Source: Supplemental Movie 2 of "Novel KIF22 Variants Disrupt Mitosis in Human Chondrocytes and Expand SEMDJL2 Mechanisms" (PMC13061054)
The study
KIF22 is a kinesin that binds chromosomes and microtubules and pushes on chromosome arms during mitosis. Variants in it are linked to a skeletal dysplasia, SEMDJL2. The authors express GFP-tagged variants from a doxycycline-inducible promoter in CHON-001 human chondrocytes and film live cell division.

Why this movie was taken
It tests R49Q, a variant found in patients who carry two copies, with or without the cell's own KIF22. Top row: cells expressing GFP only (control), chromosomes labelled with Spy-DNA (apparently cyan). Bottom row: cells expressing siRNA-resistant KIF22-R49Q-GFP (green), which also serves to follow the chromosomes. Left column: control siRNA; right column: KIF22 siRNA. Magenta in all panels is SiR-tubulin (spindle microtubules). Each panel shows a different cell. Frames are 1 min apart, 16 frames, 60x objective; three focal planes were acquired, and how they are displayed is not stated. No clock is printed. Scale bar 10 µm.

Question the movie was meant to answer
How do the chromosomes and the spindle behave during division in each of the four conditions, and do the conditions differ?

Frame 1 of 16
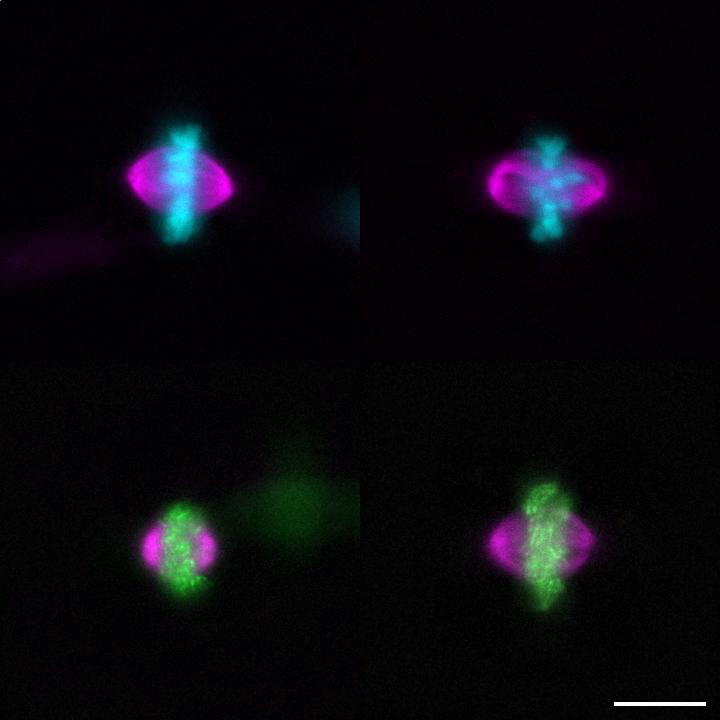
All four chondrocytes are at or near metaphase. Each has a bipolar spindle, labelled by SiR-tubulin, with its chromosomes gathered between the poles. Kinetochore microtubules hold sister chromatids toward opposite poles, while KIF22 on the chromosome arms walks toward microtubule plus ends and pushes the arms away from the poles, the polar ejection force. In other work, this push is turned down at anaphase as CDK1 activity falls, and dominant SEMDJL2 variants that stay active make separating chromosomes reverse toward the midzone. The experiment asks whether R49Q pushes normally, weakly or for too long, and whether endogenous KIF22 changes the outcome.

The GFP control has a compact plate across a fusiform spindle about 11–12 µm long. In the KIF22-depleted control, the plate is looser and some chromatin reaches into one half-spindle, which fits weakened arm ejection but could also be unfinished alignment. KIF22-R49Q-GFP coats the chromosomes in both lower cells, so the variant still localises to chromatin; whether it generates force cannot be told yet. With endogenous KIF22 depleted, the R49Q chromosomes still form a plate. The shorter spindle in the R49Q cell with control siRNA may simply be tilted out of the focal plane.

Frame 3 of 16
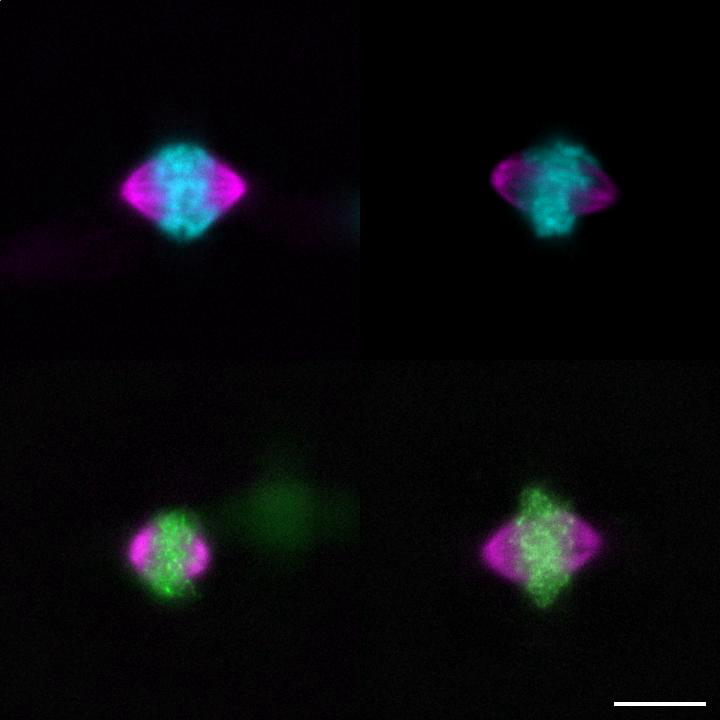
The GFP control cell is entering anaphase. Its plate holds through frame 2, then widens along the spindle from about 3.5 to 6.5 µm by frame 3, while the spindle lengthens from about 11.5 to 13.5 µm. Separase has probably cut cohesin, so kinetochore microtubules can draw sisters poleward as the poles move apart, but no clear gap separates the sets yet.

The R49Q cell without endogenous KIF22 is probably starting too: its chromatin bulges toward both poles at the centre, the outermost chromatin still lies at the equator, and its spindle has grown by about 1 µm. Trailing arms are expected this early, so this is not evidence of a persistent push. The KIF22-depleted control has a broader, uneven chromosome mass, with two prongs at one edge in frame 2; early separation or continuing disorder would both fit.

The R49Q cell with control siRNA keeps its plate and barely lengthens, so it has not clearly left metaphase. Cells should be compared from their own anaphase onset.

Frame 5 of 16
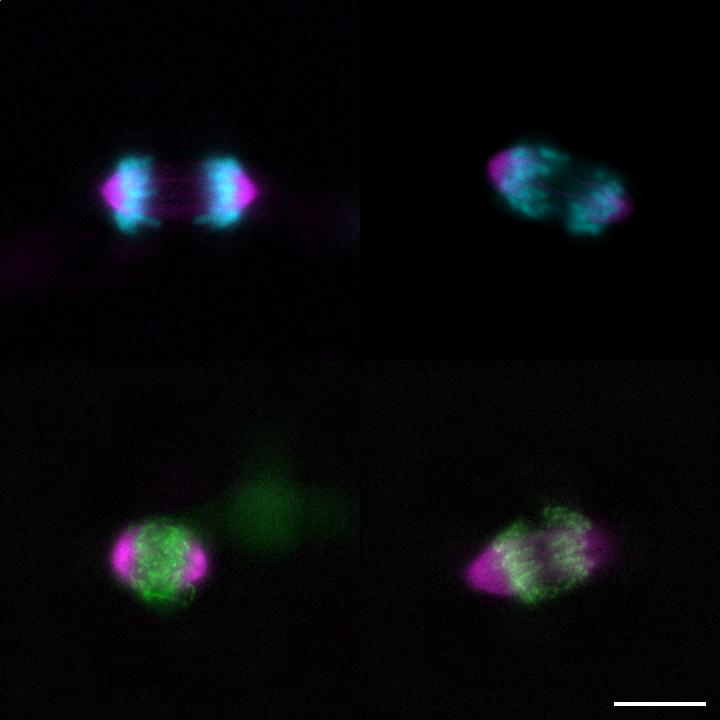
The GFP control is in full anaphase, with both of its movements running. Sister sets part at frame 4, when thin trailing arms still bridge the gap at one edge of the spindle; by frame 5 they are clear of each other and about 10 µm between centres, as the spindle grows from 13.5 to 17 µm (anaphase B). Kinetochore microtubules also shorten (anaphase A), leaving the chromosomes about 3.5 µm from their poles, with faint antiparallel bundles between the sets.

The KIF22-depleted control also splits, so its broad mass at frame 3 was probably early separation. Its sets are looser, with trailing arms, but segregation proceeds even though KIF22 should be reduced.

The R49Q cell without endogenous KIF22 lengthens its spindle to nearly 17 µm, yet its sets are only about 6 µm apart and remain well away from the poles, with outer arms curving toward the equator. Persistent R49Q pushing could oppose poleward movement, but a later onset and spindle tilt leave this tentative; no reversal is visible.

The R49Q cell with control siRNA is probably just entering anaphase: its chromatin broadens and its spindle gains about 1.5 µm.

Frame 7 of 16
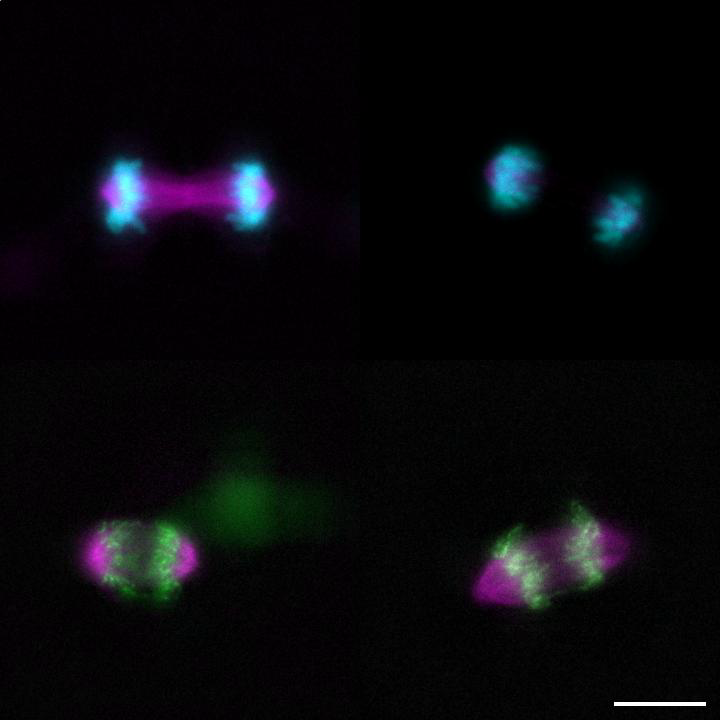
Both R49Q cells are separating sister chromosomes, but the one without endogenous KIF22 is doing so mainly by spindle elongation. Its sets move from about 6 to 7.5 µm apart as the spindle reaches nearly 18 µm, yet they still sit roughly 5–6 µm from their poles, with outer arms splayed. About four minutes after its likely onset, it lags behind where the GFP control was after two. Delay alone therefore explains this less well, and persistent R49Q pushing against anaphase A becomes more plausible; there is still no reversal.

The R49Q cell with control siRNA is now clearly in anaphase, its sets about 5.5 µm apart, with peripheral arms still trailing between them.

The GFP control has sets about 14 µm apart and close to their poles. SiR-tubulin rises strongly between them and narrows at the centre, probably as a furrow gathers the central-spindle microtubules. KIF22-depleted sets become compact and reach about 12 µm apart. Their midzone is barely visible, either because its microtubules are not yet bundled or because SiR-tubulin in that cell has been displayed more dimly since frame 2, so its brightness cannot be compared with the control's.

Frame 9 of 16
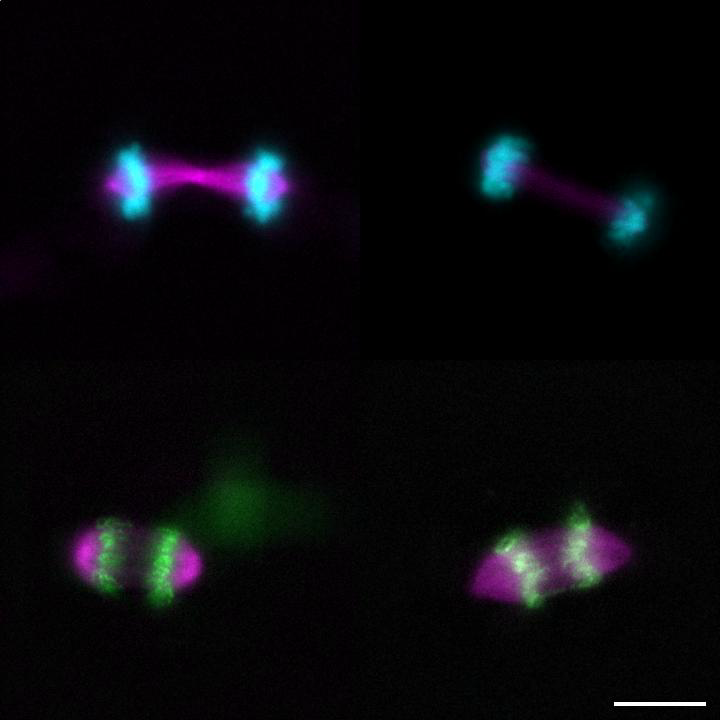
The R49Q chromosomes are not keeping up with their spindle poles, and without endogenous KIF22 they may be starting to reverse. In that cell the sets close from about 7.5 to 6.7 µm while the spindle stays near 18 µm, so the half-spindles remain long. The change is small but progressive, and it is what persistent plus-end-directed arm pushing would produce; tilt could still contribute.

The R49Q cell with control siRNA separates a little further without making poleward progress. Its spindle gains about 1.5 µm and its sets about 1 µm, mostly by frame 8, reaching roughly 6.5 µm apart. The chromosomes stay about 4 µm from their poles, close to their metaphase distance, so nearly all of their separation comes from the poles moving apart. Endogenous KIF22 is therefore not visibly preventing the defect, though knockdown efficiency is unknown.

The GFP control slows near 14 µm separation as its central spindle narrows, probably under the furrow. KIF22-depleted sets reach about 15 µm, and a midzone bundle builds up over frames 8–9, later than in the GFP control, so its earlier absence was probably assembly still in progress.

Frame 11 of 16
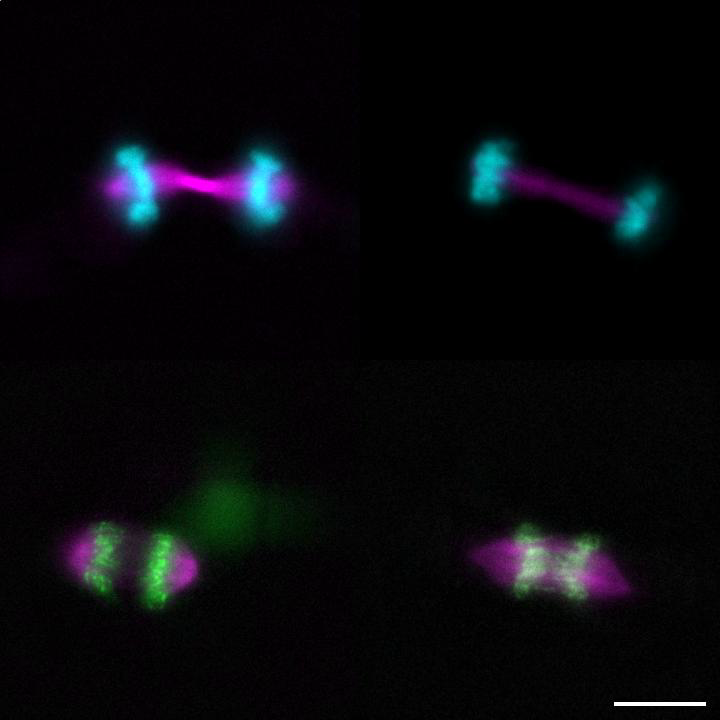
The chromosomes in the R49Q cell without endogenous KIF22 are now recongressing: having separated, the sister sets move back toward each other. They close from about 6.5 to 5.3 µm while the poles stay 17–18 µm apart. Tilt would foreshorten both distances, so it explains this poorly, even though the spindle swings by about 25°. R49Q pushing arms toward microtubule plus ends probably now outweighs poleward pull. GFP signal fills more of the gap, but whether it marks trailing arms or motor on midzone microtubules is unclear.

With control siRNA, the R49Q sets stall near 6.5 µm as their spindle lengthens slightly, to about 15 µm, so they slip a little farther from their poles. Anaphase A is making no net progress here either, but there is no clear reversal.

KIF22-depleted sets reach almost 17 µm, their central spindle more strongly labelled, so reducing the motor does not mimic R49Q. This favours excess activity over lost function. GFP-control sets hold near 14 µm while the midzone microtubules compact into a tighter bundle, consistent with furrow ingression; neither R49Q spindle has narrowed this way.

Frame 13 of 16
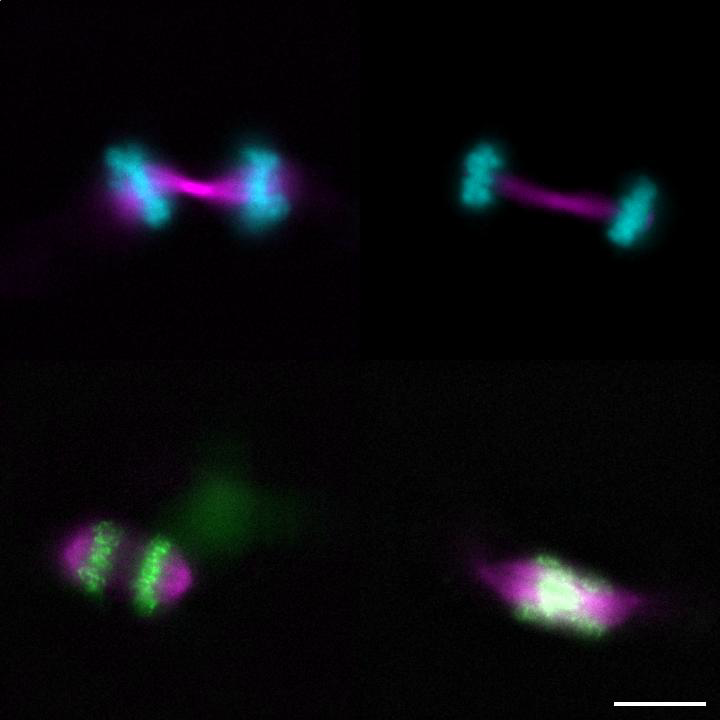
Recongression in the R49Q cell without endogenous KIF22 closes the gap at the equator: plus-end-directed arm pushing has probably overcome what remains of kinetochore pull. Its sister sets draw from about 5.3 to 4.2 µm apart by frame 12, with signal bridging them, and by frame 13 no gap can be resolved, although the poles remain about 17–18 µm apart; spindle shortening cannot explain this. The outer edges of the chromatin still lie about 10 µm apart, with arms splayed at the corners, so the sets have met in the middle rather than collapsed back into one plate. R49Q-GFP and SiR-tubulin then brighten together within a minute, most sharply at the centre. That core could be pooled chromosomes, motor gathered on overlapping microtubule plus ends, or a thicker depth of spindle in view as the cell tilts; with no DNA dye in this cell, GFP alone cannot decide.

With control siRNA, the R49Q sets remain stalled about 6 µm apart, so the defect is milder in this cell or at an earlier stage.

Both GFP-only cells stay widely separated; the GFP control's sets ease together by only about 1 µm as one tilts. The KIF22-depleted cell's central spindle brightens in the middle, as when microtubules compact toward a midbody, a step that KIF22 siRNA has not prevented.

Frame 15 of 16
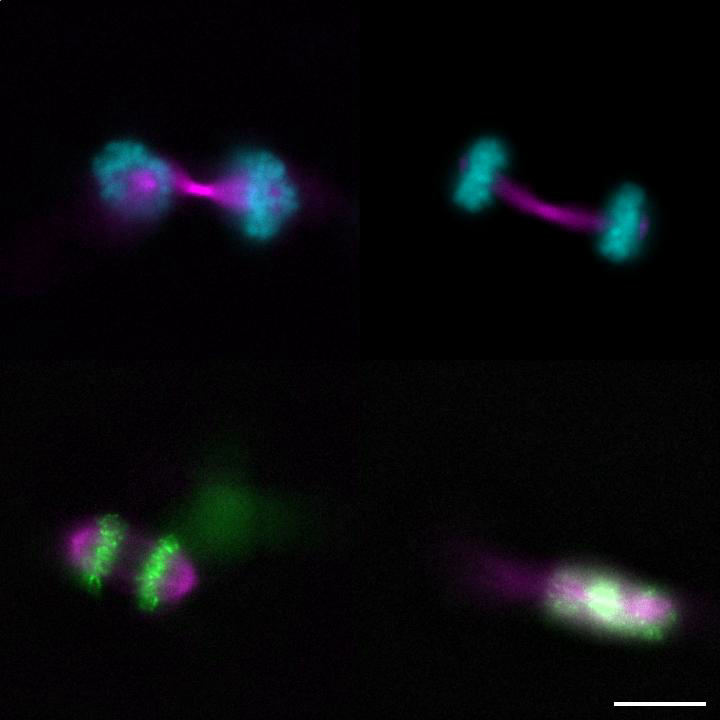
The R49Q cell without endogenous KIF22 is spreading its chromatin again, without yet re-forming two compact sets. GFP now extends over about 14 µm, up from about 10 µm, and one end of it reaches a pole. The middle of the chromatin moves about 5 µm in that direction, and the pole there moves 3–4 µm with it, so much of this is the whole assembly shifting; weakly labelled, blurred microtubules of the other half-spindle are left behind. The compact core, bright for R49Q-GFP and SiR-tubulin, lies between two tubulin-rich pockets flanked by chromatin. That position fits motor gathered on overlapping microtubules, but both signals are high together, so pooled chromatin or a thicker depth of spindle fits as well. The diffuse GFP could be spreading chromatin, released motor or defocus. In HeLa cells with R149Q or V475G, misshapen nuclei follow about two-thirds of divisions and cytokinesis fails in about a quarter to a third (PMC9302971); no outcome is visible here.

With control siRNA, the R49Q sets stay about 6 µm apart, with no bright central bundle: stalled, not reversing.

The GFP control is exiting mitosis: its chromosome masses swell and Spy-DNA dims, as expected for decondensing chromatin in forming nuclei, while its central spindle shortens to a midbody-like bundle. KIF22-depleted sets thicken slightly and stay about 16 µm apart as their bundle bends and brightens, perhaps at an earlier stage of the same exit.

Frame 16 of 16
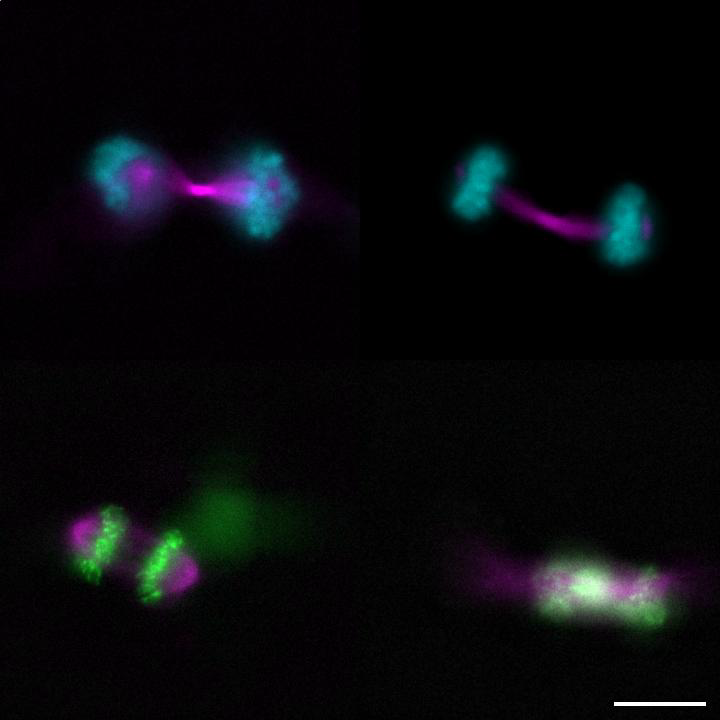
The R49Q cell without endogenous KIF22 ends the movie with its genome poorly divided but probably beginning to part again. GFP-bearing chromatin resolves into two uneven lobes roughly 10 µm apart, flanking the bright core and joined by diffuse signal, although a focus shift could also reveal the lobes. In HeLa cells with dominant variants, chromosome sets likewise separate, close and then separate again (PMC9302971). The core shrinks and dims in both R49Q-GFP and SiR-tubulin. It stays between the lobes, as expected for motor on midzone microtubules, but trapped chromatin is not excluded. The assembly narrows between the core and one lobe, where a furrow may be pressing, though nothing here marks the cell surface.

With control siRNA, the R49Q sets remain about 6–7 µm apart, stalled without full reversal. Both R49Q cells thus fit persistent arm pushing, with or without endogenous KIF22, but one cell per condition cannot show whether depletion worsens it.

In the GFP control, the microtubule bundle tightens at its waist while chromatin continues to spread into forming nuclei. KIF22-depleted sets stay 16–17 µm apart and begin to round, so KIF22 siRNA does not reproduce the R49Q defect.

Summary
Kinetochore microtubules pull sister chromosomes poleward while the spindle lengthens. KIF22 pushes chromosome arms toward microtubule plus ends and is normally turned down at anaphase.

All four cells start at or near metaphase (0 min). The GFP control enters anaphase at about 2 min, reaches 14 µm separation by 6 min, narrows its central spindle, and by 15 min has a midbody-like bundle and spreading chromatin. The KIF22-depleted control starts with a looser plate, splits by 4 min and reaches 16–17 µm by about 10 min.

In the R49Q cell without endogenous KIF22, the spindle reaches 18 µm but the sets get only about 7.5 µm apart (6 min). They then draw together until no gap can be resolved at 12 min, though their outer edges stay about 10 µm apart. By 15 min two uneven lobes flank a core bright for motor and tubulin, probably the start of a second separation. The R49Q cell with control siRNA begins anaphase near 4 min and stalls 6–7 µm apart. Persistent arm pushing against poleward pull probably explains both.

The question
Partly answered. The R49Q cells differ from both GFP-only cells: their sets make little net poleward progress and separate poorly (frames 7–16), with recongression when endogenous KIF22 is depleted (frames 9–13) and a stall when it is present. GFP-only cells segregate with or without KIF22 siRNA (frames 5–16). R49Q therefore behaves more like excess activity than lost function, and endogenous KIF22 does not visibly prevent the defect. Whether depletion worsens it is unresolved: each condition has one cell, with different onset times, and knockdown is not shown. This movie has no wild-type KIF22-GFP cell, but in the study's companion movies two such cells separate their chromosomes by 14–16 µm, while cells with the dominant variants P144T and R149Q stall or close again. The GFP-tagged motor alone is therefore an unlikely cause, although expression levels are not matched here, and in HeLa cells higher expression goes with poorer separation (PMC9302971).

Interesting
1. In the depleted R49Q cell, a central core bright for R49Q-GFP and tubulin persists while chromatin spreads around it (frames 13–16). Motor may gather on overlapping plus ends; trapped chromatin, or a thicker depth of spindle in view, are alternatives, because both signals rise together. Low confidence in which. The P144T cell in a companion movie forms a tight central bundle without such a GFP core. Test with a DNA dye plus PRC1 labelling, full focal stacks, and R49Q lacking its DNA-binding region.

2. The R49Q cell with control siRNA keeps discrete, condensed chromosome sets and no compacted central bundle about 11 min after onset, whereas the GFP control narrows its bundle within 5–7 min. Mitotic exit may be slow, or nearby chromosomes may obstruct midzone assembly. Low confidence: this is one cell, and a wild-type KIF22-GFP cell in a companion movie also keeps a broad central spindle about 10 min after onset. Test with longer imaging, a CDK1-activity sensor and furrow markers.

3. The R49Q chromosomes gain little on their poles even as the spindles elongate. The GFP control's sets go from about 6.4 to 3.3 µm from their poles (frames 2–7). The depleted R49Q sets approach to about 5 µm and slip back to 6 µm (frames 7–11), and those with control siRNA stay at 4–4.5 µm throughout, so their separation is almost all spindle elongation. Fairly confident of the imbalance, though tilt affects absolute lengths. In HeLa cells, dominant variants hold back arms more than centromeres, leave kinetochore-fibre shortening largely intact and also reduce pole separation (PMC9302971), so dragged arms are the likelier cause here. Test with kinetochore and pole markers and a motor-dead R49Q.

